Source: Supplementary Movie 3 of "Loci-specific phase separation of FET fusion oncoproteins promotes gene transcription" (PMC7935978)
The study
The authors use purified components, without cells, to ask how FET fusion proteins (the low complexity domain of FUS or EWS joined to a transcription factor's DNA-binding domain) behave on DNA. In "DNA Curtains", lambda DNA molecules are tethered by one end to a lipid bilayer, lined up at barriers, stretched in parallel by buffer flow and imaged by TIRF microscopy. When flow stops, DNA recoils towards the barrier.

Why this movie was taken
It examines the model fusion FUS-Gal4 on different DNA molecules. It accompanies an experiment with 150 nM unlabelled FUS-Gal4 and lambda DNA carrying seven Gal4-binding sites; these details are taken from that experiment, not from the movie's own caption. Green is then YOYO-1, a DNA stain, so the protein is not seen directly. The view is a tiny single-panel crop (18 by 90 pixels) with DNA running vertically. Frame interval, scale and flow state are not given; no clock is printed.

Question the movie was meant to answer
How does the green signal on neighbouring DNA molecules behave over time in the presence of FUS-Gal4?

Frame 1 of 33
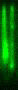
Two lambda DNA molecules, each probably tethered to the lipid bilayer by one end, lie side by side in what is probably a solution of FUS-Gal4. The Gal4 domain recognises specific sites on the DNA, seven of them if this is the engineered lambda DNA. The FUS low complexity domain is a flexible, tyrosine-rich chain that makes many weak contacts with its own kind. A protein bound at one site can therefore hold others, and in principle could bridge distant sites on one DNA or link two DNAs. The experiment asks whether such contacts are strong enough to move DNA. YOYO-1 reports only where DNA is and how densely it is packed; the protein must be inferred.

At this moment both molecules are extended and separate, with a dim gap between them along most of their length. Their upper ends line up, so the barrier is probably there and the free ends lie below, at slightly different distances. DNA is unevenly distributed: the left molecule carries a broad, dense stretch toward its free end, and the right one is fainter, with a compact spot at its tip. These could be protein-condensed segments, but slack coiling near the free end or, on the left, more than one DNA in the strand could look similar.

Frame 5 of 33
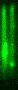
Neither DNA shortens clearly and the two do not join, so if FUS-Gal4 is making bridges here, they are not yet pulling in much DNA. Both strands stay extended with the gap between them, which suggests that flow is still holding them out; a relaxed DNA would recoil toward the barrier.

The compact spot at the tip of the right molecule shifts a little toward the barrier and then partly back, staying compact. Such wobble is expected near a free end, where flow tension is lowest. The spot's persistence fits a protein-held cluster better than a loose coil, though it does not prove one. Two much fainter thickenings further up this DNA, about a third and two thirds of the way to its tip, keep their places and could be small protein clusters on the chain.

On the left, the dense stretch stays in place while a faint tail of DNA becomes visible beyond it. The dense part is therefore probably not simply the coiled end of the strand: it could be an internal condensed segment, or the overlap of two DNAs of different extension.

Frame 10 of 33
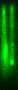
The two DNAs still do not stay joined, but their free ends now come close enough for a link to be possible. Midway through the interval, as the right tip sits closest to the barrier and directly beside the left molecule's dense stretch, YOYO-1 signal almost fills the gap between them; a shallow dip remains, and the gap then largely reopens. FUS-Gal4 on each DNA could have made a weak, short-lived contact, but two neighbouring ends blurring into each other, or compression, would look the same.

The right tip sits slightly nearer the barrier than before, and its bright region is longer than the earlier compact spot. Some nearby DNA may be gathering there, through protein bridging or slack coiling; the shift itself is hardly beyond the earlier wobble. Both molecules otherwise remain extended, so any gathering is confined to the low-tension end.

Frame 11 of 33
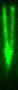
The two DNAs are now joined near their free ends, making a V with both barrier ends still apart. The left molecule's dense stretch and the right molecule's tip have become one bright mass midway between their former paths, and the right DNA's separate lower end is gone. Both strands lean inward, the left one more, as expected if flow is pulling on a shared load held by two tethers; blurring of two free ends would not easily tilt the strands this way.

FUS-Gal4 could provide the link: Gal4 domains hold protein on each DNA while FUS low complexity domains stick to each other across the gap. Simple tangling or sticking of the ends is a serious alternative, because in another movie of this study a few neighbouring DNAs already form such Vs before any fusion protein has arrived. The step also cannot be timed. The strands sharpen and shift slightly together at the same moment, so more time may have passed here than between other frames, perhaps including a spell without flow; in a related protocol from this laboratory, flow is stopped so that recoiled DNAs can meet their neighbours (PMC10195810).

The joined end lies about as far from the barrier as before, so this is joining between molecules, with little lengthwise compaction.

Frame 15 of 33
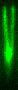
The link between the two DNAs holds. Their ends stay joined in one dense mass in each new image of this interval, while their barrier ends stay apart. The earlier gap-filling came and went, so this persistence argues against a chance overlap of fluctuating ends. Many FUS-FUS contacts acting together could explain it: single weak bonds can break and re-form while the others keep the DNAs joined. An entanglement would also persist, so the protein's role is still inferred.

The V keeps its shape, with the left strand leaning in somewhat more than the right; the whole pair shifts a little sideways together, so this is not a change in how the two tethers share the load. A faint, diffuse tail persists past the mass, probably a loose DNA end outside the junction, so at least one DNA seems to be held internally rather than at its very tip. In another movie of this study, many DNAs carrying FUS-Gal4 condensates also have a dense mass partway along with a faint tail beyond it, which fits a junction at an internal condensed segment.

The mass comes no clearly closer to the barrier, so the contacts are holding the DNAs together without reeling in much of the stretched DNA.

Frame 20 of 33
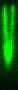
The link between the two DNAs holds, and in the last step of the interval the joined region appears to lengthen toward the barrier. Until then the dense mass keeps nearly the same extent; its bright core then reaches further into the fork where the strands converge, while its far edge stays in place. Zippering could do this: next to an existing junction the two DNAs are already close, so FUS-Gal4 on facing stretches could add new FUS-FUS contacts there more easily than far up the strands. But in the same step both strands become brighter and nearly twice as broad even near the barrier, where no junction lies. Much of the growth could therefore be a change in focus or in the DNA's distance from the surface, and zippering is only a guess.

The diffuse tail beyond the junction is weaker and shorter than before, perhaps because loose DNA is being gathered into the mass, although it fluctuates. The barrier ends stay separate, and the far edge has not retreated, so the pair as a whole is not clearly shortening.

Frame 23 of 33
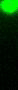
Both DNAs recoil to the barrier within a single frame interval, most likely because flow has stopped. They are still extended and joined in the image just before; then the strands and their shared mass vanish from the stretched region, and YOYO-1 signal is concentrated in one dense mass at the barrier. Without drag, a tethered DNA collapses into a random coil entropically; in another movie of this study almost a whole curtain recoils and re-extends in this way before any fusion protein arrives. FUS-Gal4 condensation could also shorten DNA, but the joined end had held its distance from the barrier for many frames, so sudden protein-driven reeling-in is unlikely. Breakage would have carried DNA away instead.

The complete retreat shows that the junction was not stuck to the surface. The single mass does not prove fusion, since two neighbouring coils would overlap here. Relaxed, crowded DNA does give FUS-Gal4 more chances to form bridges; re-extension would test which links hold.

Up to the recoil the fork neither advances nor clearly reopens, so it gives no further evidence for or against zippering.

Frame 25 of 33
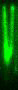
Both DNAs stretch out again within a single frame interval, still joined near their far ends, so flow has most likely resumed and the recoil was reversible. The two strands run separately from the barrier and converge on one dense mass, recreating the V.

This is the re-extension test. The link either survived relaxation or re-formed among the crowded coils before the strands were pulled straight; its return to within about 5% of its earlier distance from the barrier favours survival. Many FUS-FUS contacts between DNA-bound FUS-Gal4 molecules could withstand this, since drag on the mass must break many of them together. A tangle could also survive: in another movie of this study, paired DNAs keep their V through a recoil before fusion protein arrives. The protein's role therefore remains inferred.

The gap along most of the strands also reopens. Crowding at the barrier therefore did not glue the DNAs along their whole length, and any extra bridges made there were too few or too weak to resist flow. Faint signal now runs beside the right strand, probably a third, neighbouring DNA that stays separate. Neither joined DNA stays collapsed, which supports entropic recoil over protein-driven reeling-in.

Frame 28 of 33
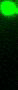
Both DNAs collapse to the barrier a second time, again within a single frame interval, so flow has most likely stopped again. Up to the frame before, they hold the same V, with separate strands converging on a dense shared mass. The next frame leaves all resolvable YOYO-1 signal in one broad mass at the barrier. Such an abrupt, repeated collapse fits entropic recoil once drag is removed; FUS-Gal4 contacts slowly reeling in DNA would more likely shorten the V first, and it does not shorten. The faint neighbouring DNA recoils too, adding signal beside the mass at the barrier, so the cause acts on all the molecules and not on the linked pair alone.

The link therefore bore flow tension after the first relaxation, as expected if many FUS-FUS contacts share the load, though a tangle could do the same. A faint tail is again visible beyond the junction before the recoil, so some DNA probably still lies outside the link; this weakens the earlier idea that loose DNA had been gathered in.

While the coils overlap, the link itself cannot be assessed. Another re-extension would test it again.

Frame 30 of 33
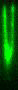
Both DNAs stretch out again within a single frame interval, still joined toward their free ends, so flow has most likely resumed and a link is again present after a second relaxation. Two separate strands leave the barrier, run nearly parallel at first, and meet in one dense YOYO-1 mass that tapers away from it.

The junction's return to the far-end region after both collapses favours survival of one link, since links made at random between crowded coils should sometimes appear nearer the barrier. Re-formation at the same sticky, protein-rich segments remains possible. Many FUS-FUS contacts between DNA-bound FUS-Gal4 could hold through slack and tension alike, but so could an entanglement or sticky ends: Vs seen before protein arrives in another movie of this study also outlast a recoil. Persistence alone therefore does not identify FUS-Gal4 as the link.

The gap again remains open along most of the strands, so another spell of crowding has not zipped them together. The faint third DNA is no longer beside the pair. A diffuse tail beyond the mass suggests some DNA still lies outside the link.

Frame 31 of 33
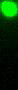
Both DNAs collapse to the barrier a third time within one frame interval, most likely because flow has stopped again. The V was fully extended one frame earlier; now neither strand nor the junction remains in the stretched region, and YOYO-1 marks one rounded mass spanning both tether positions.

The repeated full recoil says something about the DNA between tether and junction: it is still flexible and elastic. If FUS-Gal4 had coated it in a stiff layer, or stuck it to the bilayer, some of it should have lagged or stayed behind. That fits protein acting mainly at limited segments, such as clustered Gal4 sites, with ordinary DNA between them, although the protein is not seen.

The mass is too bright and too blurred to tell loose, overlapping coils from a denser protein-DNA condensate. The link is again hidden, and only another re-extension could show whether it survives this third relaxation.

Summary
FUS-Gal4 is expected to bind DNA through its Gal4 domain, while its FUS low complexity domain makes many weak contacts with other copies; together these could link DNA molecules. YOYO-1 shows only the DNA. The frame interval is unknown, and only 20 of the 33 frames are new images, the rest repeats, so frame numbers give order and not elapsed time.

Two tethered DNAs begin extended and separate, the left with a dense stretch and the right with a compact tip (frame 1). Their ends come close briefly before frame 10, then part. At frame 11 they are joined near their free ends, forming a V with separate barrier ends. The strands sharpen and shift at this step, so time, possibly a flow stop, may be missing before it. The link holds through frames 11–22 with no clear shortening toward the barrier. The joined region looks longer from frame 20, but the strands broaden everywhere in the same step.

Both DNAs recoil to the barrier at frame 23, re-extend still joined at frame 25, recoil at frame 28, re-extend joined at frame 30, recoil at frame 31, and re-extend joined once more in the final frame 33. Each reversal takes one step between images. They most likely reflect flow stopping and restarting, with relaxed DNA coiling entropically; a related protocol from this laboratory switches flow on and off during acquisition (PMC10195810). A faint third DNA beside the pair in frames 25–27 stays separate.

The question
The YOYO-1 signals of neighbouring DNAs start separate, are merged near the free ends from frame 11, and stay merged whenever the DNAs are extended (frames 11–22, 25–27, 30 and 33). The strands nearer the barrier remain apart. The link therefore bears flow tension and is present after all three relaxations, with the junction always within about 5% of its earlier distance from the barrier. This supports durable joining between DNA molecules. The merged masses at frames 23, 28 and 31 are not independent evidence, because neighbouring coils would overlap there anyway.

The authors' caption reads this as FUS-Gal4 condensates on different DNAs fusing. The movie answers clearly how the DNA behaves, but only partly whether FUS-Gal4 causes it: the protein is unseen and this is one pair. In Supplementary Movie 1, some neighbouring DNAs form Vs before the fusion protein's signal arrives, and these survive a recoil, so a V alone is not proof of protein bridging. In Supplementary Movie 4, with FUS-Gal4 condensates formed, about half of the resolved DNAs carry a dense mass partway along, often with a faint tail beyond, as here; such masses are rare on the DNAs in Movie 1 before protein arrives. That supports reading the masses as condensates, though the two movies use different DNA.

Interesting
1. The DNAs join without clearly shortening. FUS-Gal4 may bridge molecules under tension that prevents it from compacting them. I am fairly sure of the observation, unsure of the cause. Varying flow rate and measuring length and joining separately would test it.

2. The junction returns toward the free ends after each of three relaxations, while the gap along most of the strands stays open. Bridging may be confined to protein-rich segments, possibly the Gal4 sites, with elastic DNA between. Confidence is moderate to low; a junction surviving at one place by tangling would look similar. Labelled FUS-Gal4, DNA with relocated or no sites, and low complexity domain mutants that cannot self-associate would distinguish these, as would counting how often Vs form with and without protein.

3. A brief apparent contact precedes the lasting link. Joining may need enough weak contacts to form at once, or may need relaxed, crowded DNA during a flow stop that the movie does not show. Confidence is low, because blur could mimic the first contact and the joining step is not timed. Faster, continuous imaging of many pairs across protein concentrations could measure how often contacts fail, and how long they last.

